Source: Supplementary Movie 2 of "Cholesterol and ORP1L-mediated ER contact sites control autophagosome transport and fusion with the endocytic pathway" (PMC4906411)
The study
The authors ask what controls the transport and positioning of autophagosomes, the vesicles that carry cytosolic material to lysosomes for degradation, in cultured human cells, and whether cellular cholesterol plays a part.

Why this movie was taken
It is one of three live recordings of MelJuSo (human melanoma) cells under different cholesterol conditions: normal medium (Movie 1), cholesterol-limiting medium (this movie) and endosomal cholesterol accumulation (Movie 3). Here cholesterol was lowered with delipidized serum plus lovastatin, with mevalonate added to supply non-sterol products. Cells were transfected with mCherry-LC3 (red), marking autophagic vacuoles; not every cell need express it. Lysotracker green marks acidic late endosomes and lysosomes; yellow or orange means both signals overlap. The colour assignment comes from the methods, not from a label in the frames. Single confocal view, 8 min in total, one image about every 10 s; no clock or scale bar is visible.

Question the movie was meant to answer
When cholesterol is limited, where in the cell are the LC3 vesicles, how do they move over time, and do they also carry Lysotracker?

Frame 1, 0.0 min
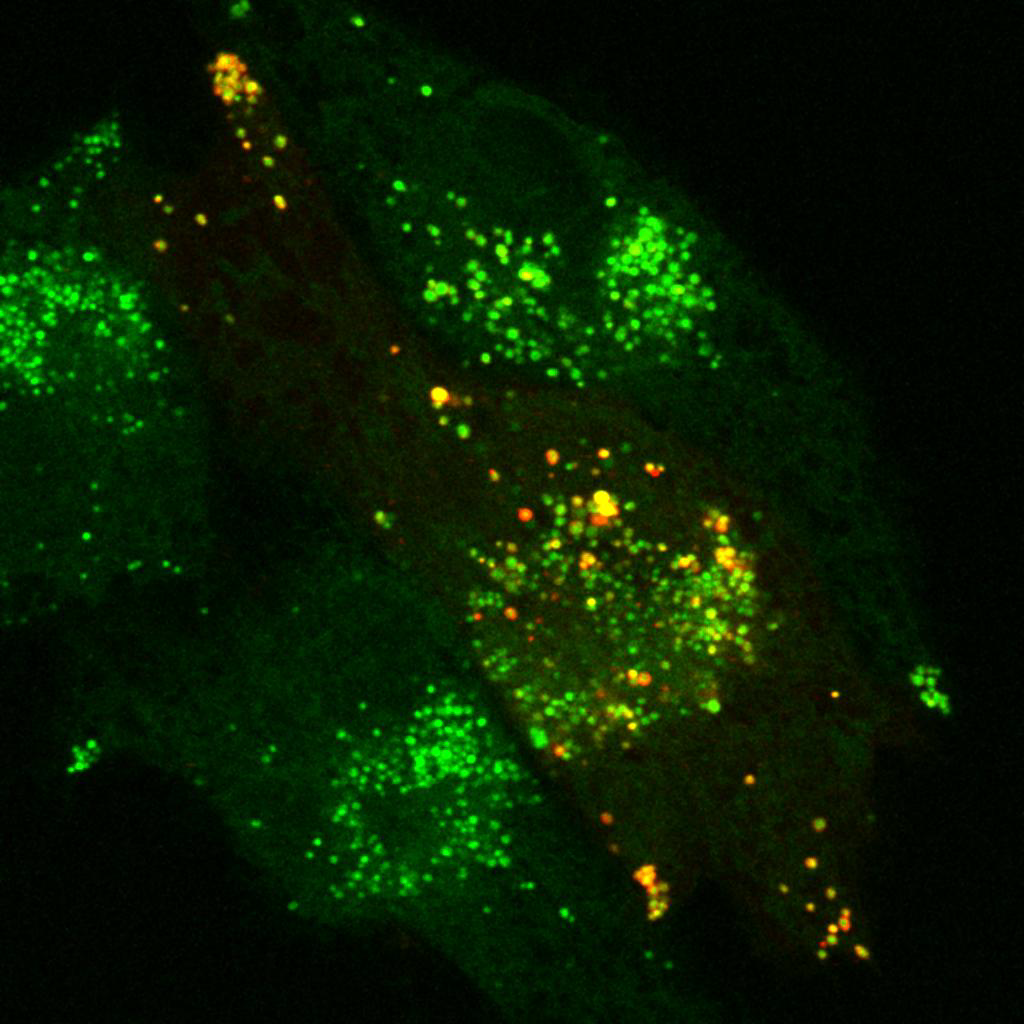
The cell in the centre is moving its autophagic vacuoles and lysosomes under low cholesterol. Autophagosomes enclose cytosolic cargo in LC3-bearing membranes, then fuse with late endosomes and lysosomes, whose acidity retains Lysotracker. Because mCherry tolerates acid, LC3 signal can persist after fusion. In other work, dynein carries these vesicles along microtubules toward the cell centre and kinesins carry them outward; the Rab7-bound sterol sensor ORP1L permits dynein recruitment when cholesterol is high and, when it is low, binds the ER protein VAP-A and opposes that recruitment [PMC11282085]. The movie probes whether autophagosomes follow similar logic.

Only this elongated cell clearly expresses mCherry-LC3; its neighbours carry mainly Lysotracker. Its vacuoles occupy two regions: a broad central population, probably beside the nucleus, whose faint outline lies toward the long arm, and groups at the far ends of its protrusions, with few in between. Two of these end groups are tight; the third, at one corner of the broad protrusion, is still strung out. Most tip vacuoles carry both markers, suggesting acidic amphisomes or autolysosomes, although touching vesicles could also overlap. A few LC3-dominant vacuoles may be less acidic. Some unlabelled neighbours also hold acidic vesicles at their edges, so mCherry-LC3 expression is not required for peripheral accumulation. This fits a bias toward outward transport, but one frame shows position, not movement, and the central population remains substantial.

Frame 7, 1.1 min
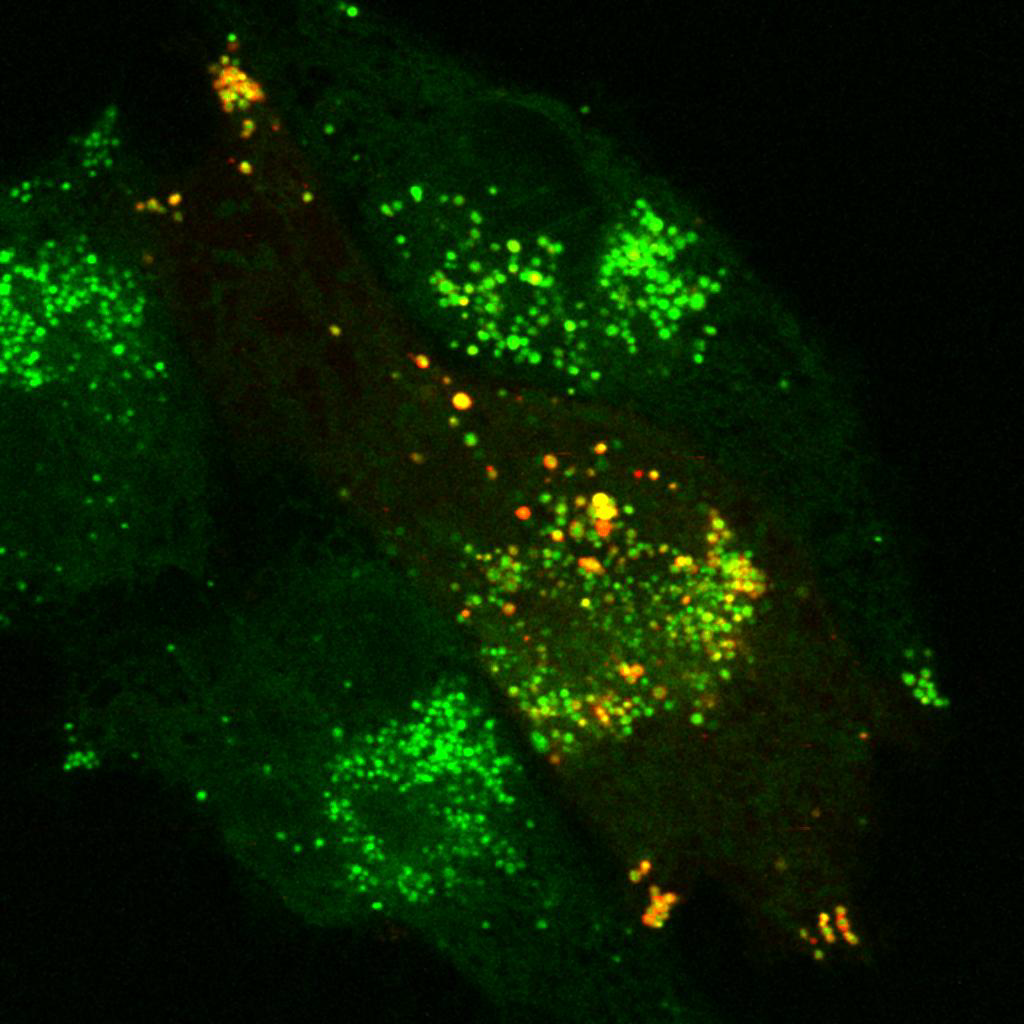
Over this minute the LC3 vacuoles move in both directions, but those at the tips mostly stay there. In the broad protrusion opposite the long arm, vacuoles that were strung along the final stretch draw into a compact group at the tip, largely within the first 10-20 s, and remain there. Kinesin runs toward microtubule plus ends, with little dynein-driven return, would explain this, although tethering at the cortex could also hold them.

Inward transport is not abolished. A vacuole carrying both markers appears in the long arm and seems to run toward the cell body at about 0.5-0.9 min, then slows near a large, almost stationary vacuole. So low cholesterol probably shifts the motor balance rather than eliminating dynein activity.

Most central vacuoles only jostle, perhaps because they are tethered or crowded. Several LC3-dominant ones gain no obvious Lysotracker, while most tip vacuoles keep both markers. The neighbours' peripheral lysosome groups also persist.

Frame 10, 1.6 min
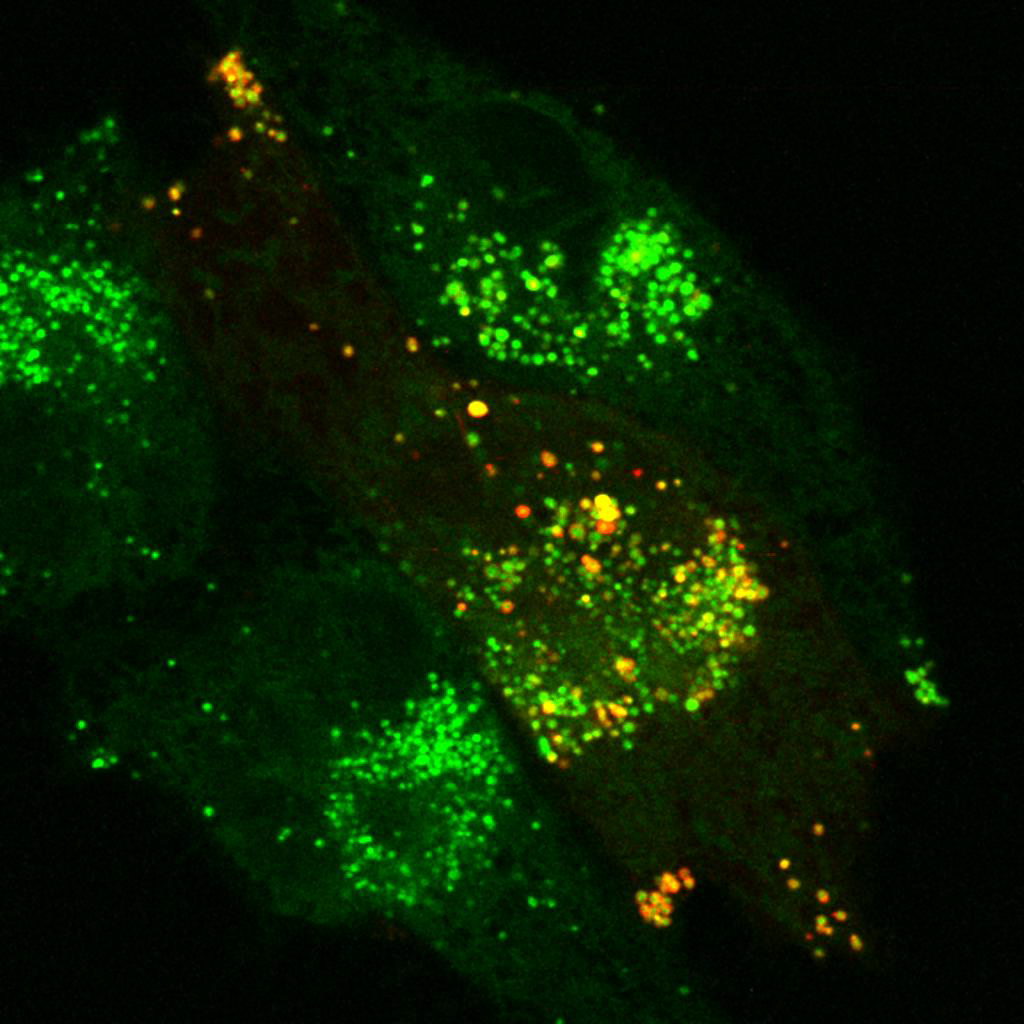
The cell keeps exchanging vacuoles within its protrusions without emptying the tips, so retention there is dynamic. At one corner of the broad protrusion, the tight group loosens from about 1.2 min into a short string reaching back toward the cell body. Some vacuoles probably step inward, although newcomers could add to the string, and 10 s sampling cannot keep every identity. The previous note's view of lasting compaction is therefore too strong. The other corner and the long arm's tip stay densely packed, consistent with outward-biased transport or local tethering.

In the long arm, a vacuole near the large, slowly inward-drifting one extends a thin mCherry-LC3 process at 1.2-1.4 min. By 1.6 min a similar thread lies nearer the centre, apparently detached. This may be a membrane tubule drawn out by a motor along a microtubule. Its lack of visible Lysotracker could reflect low acidity or simply little lumen. Tip vacuoles mostly keep both markers, and the central population barely rearranges.

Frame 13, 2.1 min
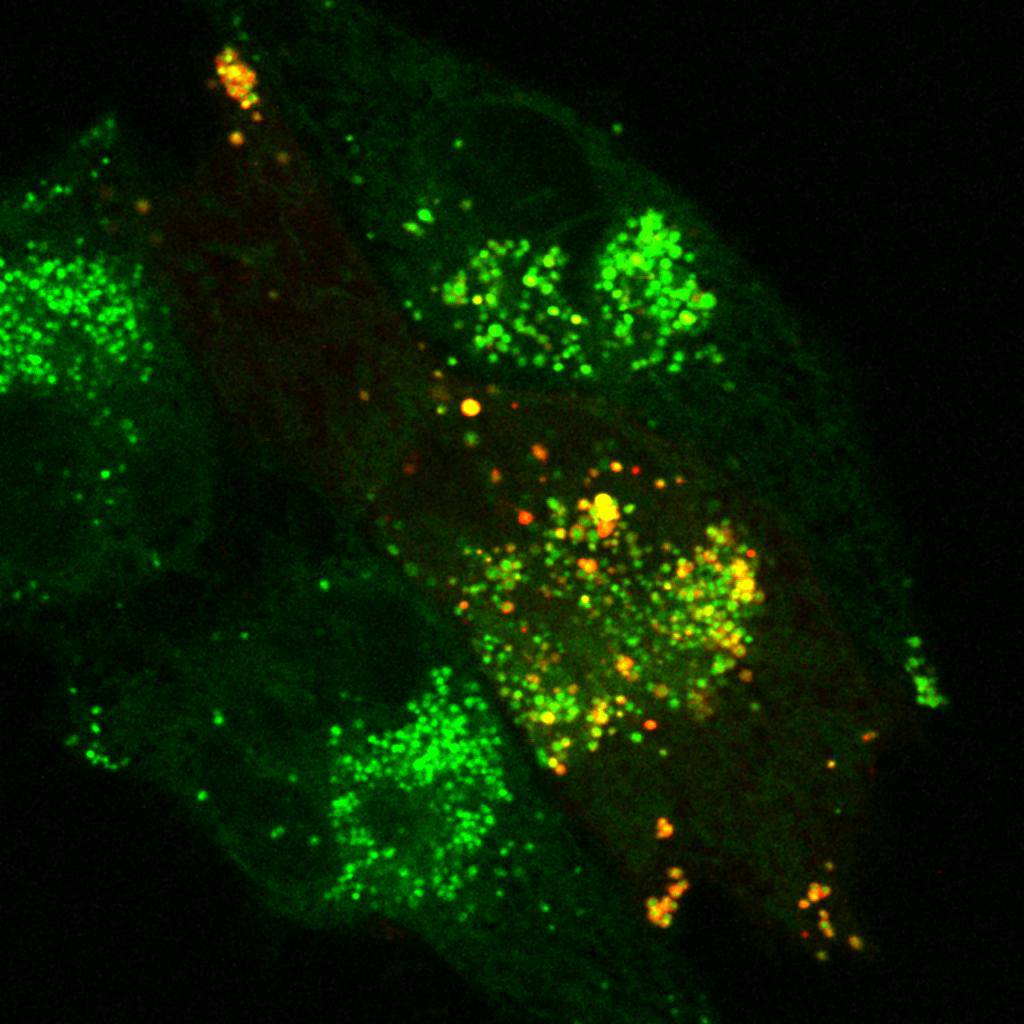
The cell now releases a small packet of vacuoles from the corner of the broad protrusion that had stayed packed, while the other corner partly regathers, so both sites exchange cargo. The packet stretches inward at 1.8 min, separates by 2.0 min and then slows, still carrying both markers. Its vacuoles stay together, perhaps because they adhere or share a track; dynein is a plausible driver, unseen here. Most of that group remains behind, so the peripheral bias persists despite inward steps. The long arm's tip also stays packed.

At the edge of the central population, an LC3-dominant vacuole stays close to a Lysotracker-bearing vesicle from 2.0 to 2.1 min, but they end side by side, so contact is clear and fusion is not. Another LC3-dominant vacuole extends a thin LC3 thread toward the long arm at 2.0 min, fainter by 2.1 min, which supports membrane tubulation. The large vacuole in the arm has essentially stopped drifting inward.

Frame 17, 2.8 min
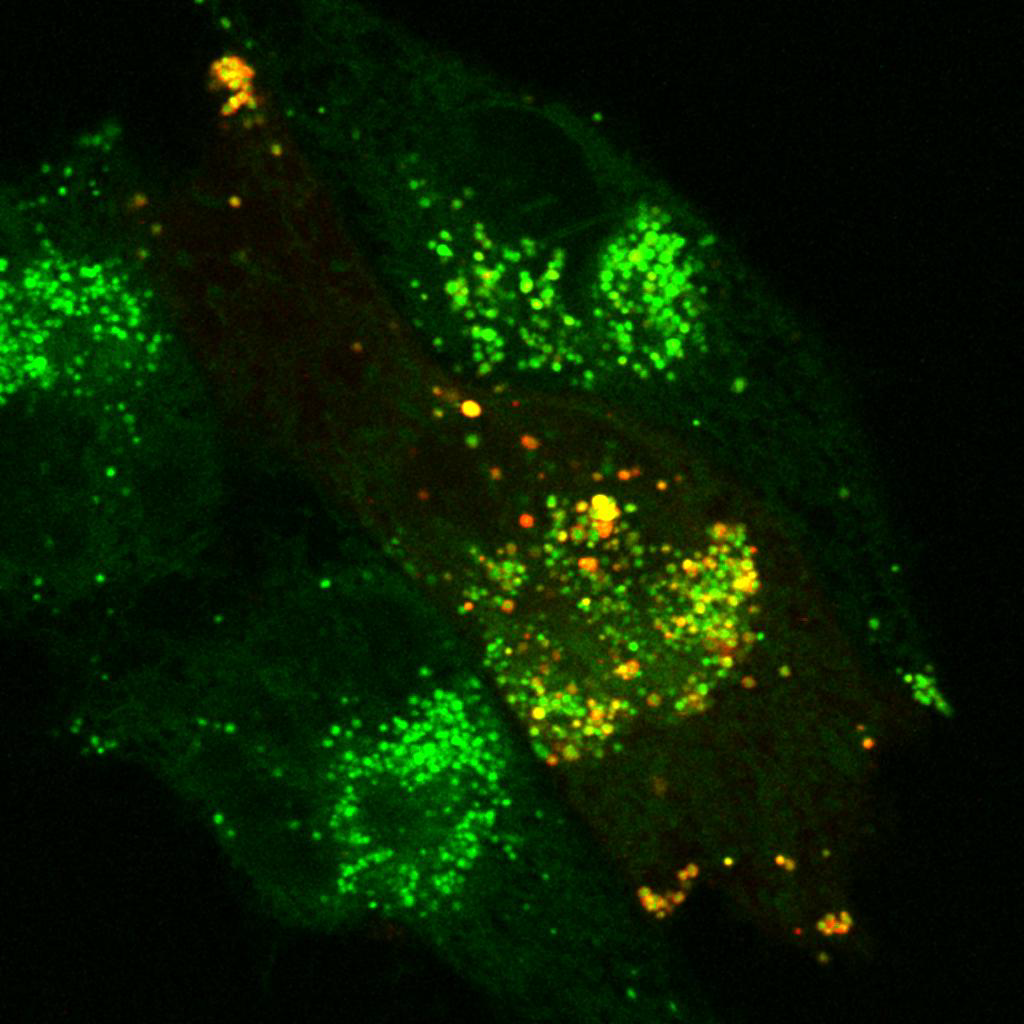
The cell now carries the packet released from one corner of the broad protrusion most of the way toward the central population, so inward transport can span this protrusion. The packet shifts back and forth until 2.5 min, then dims and blurs as it leaves focus, but a faint LC3 patch continues inward at 2.7 and 2.8 min, advancing by a similar distance in each interval. That steady progress fits a dynein-driven run, although the motor is unseen and identity rests on the continuous path. The vacuoles left at that corner form a short string along its inward side. The opposite corner sends a few vacuoles inward from about 2.3 min, while those left behind draw into a compact group by 2.8 min. Competing motors, with repeated capture at the cortex, could produce both outcomes.

In the long arm, scattered vacuoles appear just behind the tip at 2.3-2.5 min and change position between frames, yet the tip group persists, mostly carrying both markers. Centrally, the LC3-dominant vacuole and its Lysotracker-bearing partner remain close without clear fusion; most other vacuoles jostle locally, and the large vacuole stays put.

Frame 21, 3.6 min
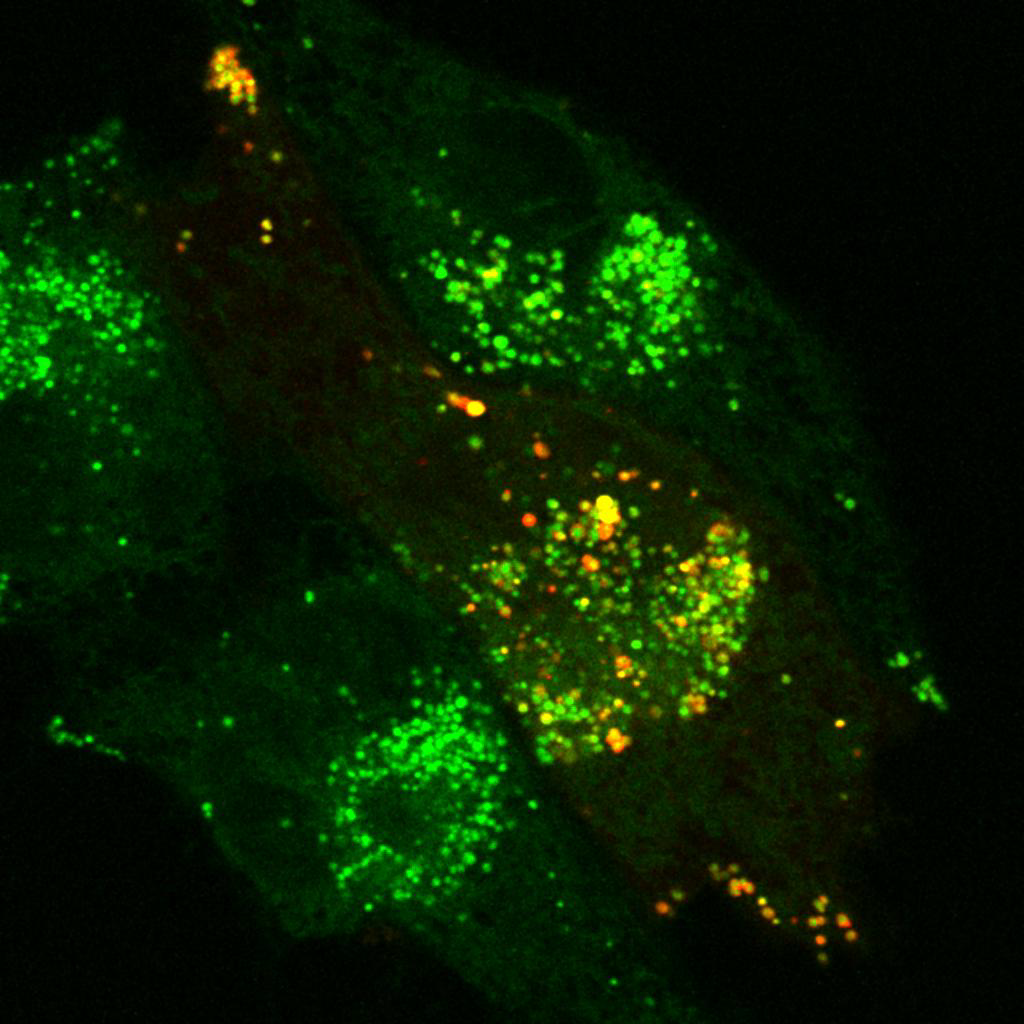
The cell delivers one packet to its central population while redistributing the remaining vacuoles along the edge of its broad protrusion. The packet that was moving inward out of focus remains a faint patch closer to the centre at 3.0 min, then sharpens by 3.2 min as a compact cluster carrying both markers at the central margin, where it stays. Dynein therefore probably still works on some vacuoles here.

Other vacuoles leave a corner without returning to the centre. The compact group at one corner loosens by 3.0 min, then the other thins as vacuoles spread along the concave edge between them. By 3.4 min they form an arc, and by 3.6 min the second corner keeps only about two. Permanent tethering at the corners, which I offered earlier, now looks unlikely there; motors on microtubules following the edge, or repeated detachment and recapture, fit better. Most still carry both markers and stay peripheral, and the long arm's tip stays packed.

In the long arm, an elongated LC3-dominant body comes to abut the large vacuole by 3.6 min, suggesting contact, not proven fusion. One neighbour's lysosomes also line up at its far edge.

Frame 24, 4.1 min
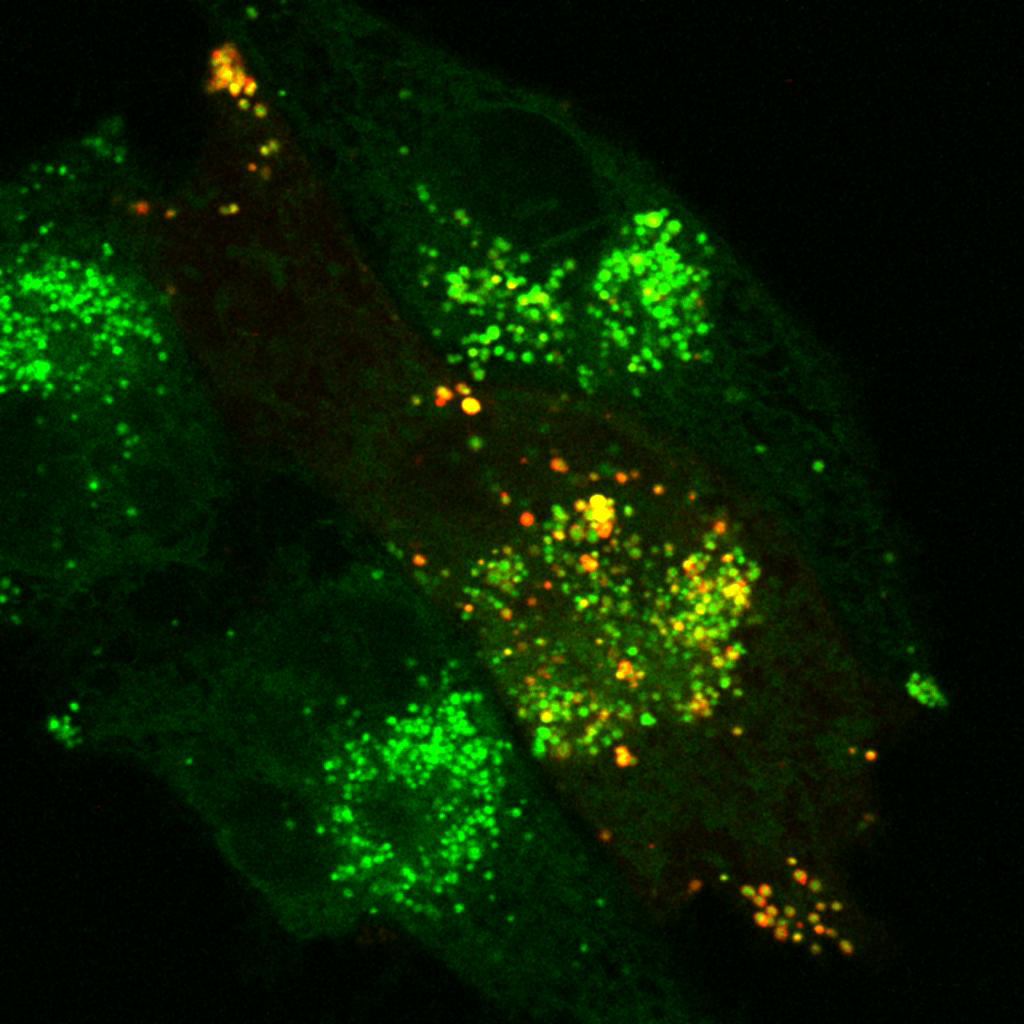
The cell is now collecting its broad-protrusion vacuoles at one corner: the arc along the concave edge empties toward that corner by 3.9 min, and a loose group forms there. The other corner keeps almost none, and its last vacuole shifts along the edge. This looks like exchange within the periphery rather than return to the centre. A vacuole with both markers runs outward to the protrusion's side between 3.6 and 3.7 min, then nearly stops. A kinesin run ending near a microtubule end would explain that.

At the long arm's tip, vacuoles trail inward as a short string, yet the packed core stays, so retention is still partial. The elongated LC3-rich body beside the large vacuole resolves into separate small vacuoles by 3.9 min, so their contact was probably not fusion.

Two neighbours without evident mCherry-LC3 also draw strung-out lysosomes into compact groups at their tips, arguing against an expression artefact. Central vacuoles mostly jostle, and a prominent LC3-dominant one gains no Lysotracker.

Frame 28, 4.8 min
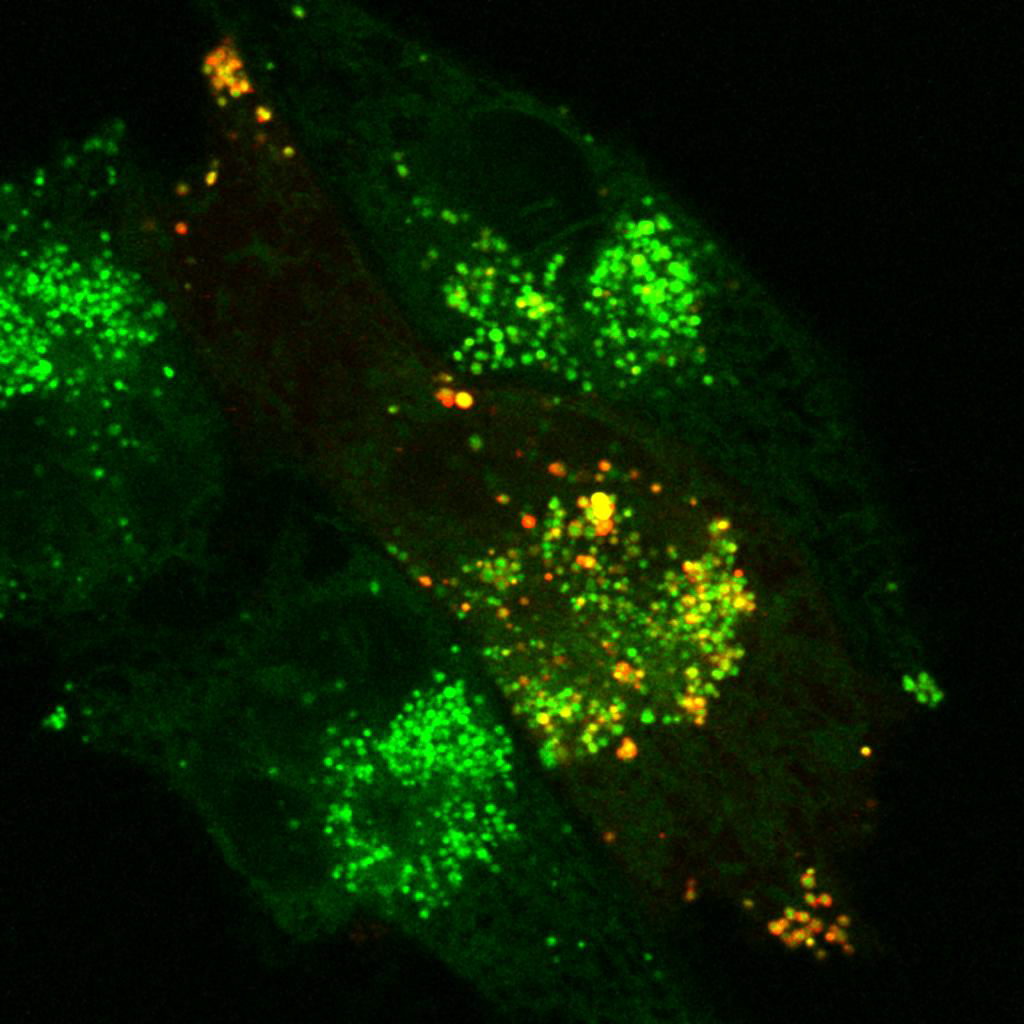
The cell finishes gathering its broad-protrusion vacuoles at one corner: the loose group draws into a compact cluster by 4.4-4.6 min, then a few extend inward again by 4.8 min. The opposite corner stays nearly empty. This repeated compaction and loosening suggests an outward bias opposed by brief inward pulls, though a change in the protrusion's edge could also help pack them.

In the long arm, much of the string trailing behind the tip closes up toward the packed core by 4.6 min, so those vacuoles probably returned rather than escaping. Along the arm's other side, an LC3-dominant vacuole appears to shift inward in short steps, consistent with some remaining dynein activity. The vacuole that ran to the protrusion's side has stayed close to where it stopped.

Tip vacuoles still carry both markers. Central ones mostly jostle, the prominent LC3-dominant vacuole still gains no obvious Lysotracker, and the neighbours' peripheral lysosome groups persist.

